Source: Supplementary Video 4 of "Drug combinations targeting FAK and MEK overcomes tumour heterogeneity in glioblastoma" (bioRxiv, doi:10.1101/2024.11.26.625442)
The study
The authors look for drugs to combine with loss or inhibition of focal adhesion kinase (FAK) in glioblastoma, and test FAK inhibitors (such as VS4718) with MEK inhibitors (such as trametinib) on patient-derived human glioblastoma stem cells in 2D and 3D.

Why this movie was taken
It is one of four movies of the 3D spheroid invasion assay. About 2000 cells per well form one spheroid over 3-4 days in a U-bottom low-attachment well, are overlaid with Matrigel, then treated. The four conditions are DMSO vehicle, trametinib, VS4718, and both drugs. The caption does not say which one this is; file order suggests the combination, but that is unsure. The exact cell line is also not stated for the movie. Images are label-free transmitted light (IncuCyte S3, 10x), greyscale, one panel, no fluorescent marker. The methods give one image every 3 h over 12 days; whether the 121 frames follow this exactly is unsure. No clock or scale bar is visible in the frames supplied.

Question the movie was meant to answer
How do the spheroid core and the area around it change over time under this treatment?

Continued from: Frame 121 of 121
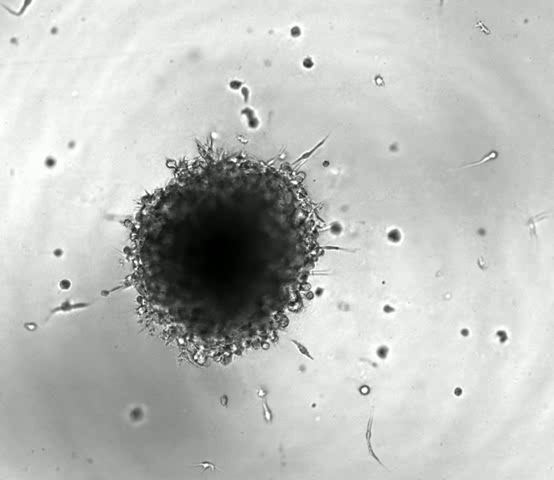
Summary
Glioblastoma stem cells form a cohesive spheroid, and the Matrigel overlay gives them a matrix to grip. Invasion then probably runs on integrin adhesion and actomyosin, with FAK and MEK-ERK known from other work to support it. Times assume 3 h per frame; 121 frames would then span 15 days rather than the stated 12, so they may run long.

The spheroid first tightens by about 3%, then rim cells extend fine processes from frames 3-4 (6-9 h). By frames 31-36 (90-105 h) spindles ring the rim and single cells have left. From about frame 40 the cells also strain the gel, drawing the detached cluster into the collar by frame 81 (240 h). Invaders extend, contract, round up, restart and sometimes return, to the end (360 h). The area they occupy outside the core peaks near frame 87 (about 260 h), then falls by roughly a fifth to a quarter as long spindles give way to rounded collar cells. The core peaks early (frame 15), narrows slightly to frame 56, then widens slowly by about 15%, though the collar blurs the edge.

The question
In this well the core stays cohesive, hardly grows and does not visibly break down: it ends about 16% wider than at frame 2. Its surroundings go from almost no outreach (frame 1) to spindle invasion (frame 36), wide single-cell dispersal (frames 74-93), then a shrinking invaded zone with persistent motile cells (frame 121).

The study's other three movies give context. From similar starting sizes, their cores widen about 2.0-fold (Video 1), 1.7-fold (Video 2) and 1.8-fold (Video 3). Occupied area outside the core is still rising at the end in Videos 1 and 2, and dips only slightly late in Video 3. The authors' text describes the combination as invasion that rises then declines, with little core growth. This well fits that best, but its label is inferred, each condition is one well, and the decline comes later here than the 72 h they give. If it is the combination, growth is strongly restrained and invasion is limited, not abolished. Darkness without viability or proliferation markers does not separate thickness from necrosis, or arrest from balanced division and loss.

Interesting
1. The spheroid draws in a neighbouring cluster (frames 36-81) and specks on several sides, some still moving at the end. Cells probably deform the matrix over long distances. Glioblastoma spheroids in collagen can contract gel by surface tension before cells migrate [PMC11069407]; here the pull becomes clear only after invasion starts, favouring traction. I am fairly confident of traction, less so of direct pulling (brief rim contact at frames 43-44, bridging from 62) or fusion. Beads in the gel, with blebbistatin or FAK inhibition, and differently labelled clusters would test these.

2. Some invaders round up and later re-elongate (frames 42-56, 74-81, 115-121), and some crawl back toward the spheroid (frames 79-81, 95-104). Rounding is therefore a poor proxy for death. I am confident for the followed cells; the cause, adhesion loss or mitosis, is unknown. Nuclear and caspase reporters with single-cell tracking would separate these.

3. Growth stays low while cells keep moving. In other work trametinib mainly arrested glioblastoma cells and left some more invasive [PMC7198577], and a FAK inhibitor also arrested them [PMC7281094]. The late loss of spindles could reflect weakened adhesion, division, death, or remodelled matrix. I am fairly sure of the change, though focus contributes, and unsure of its cause. EdU, cleaved caspase-3 and phospho-FAK/ERK staining in all four conditions would help.

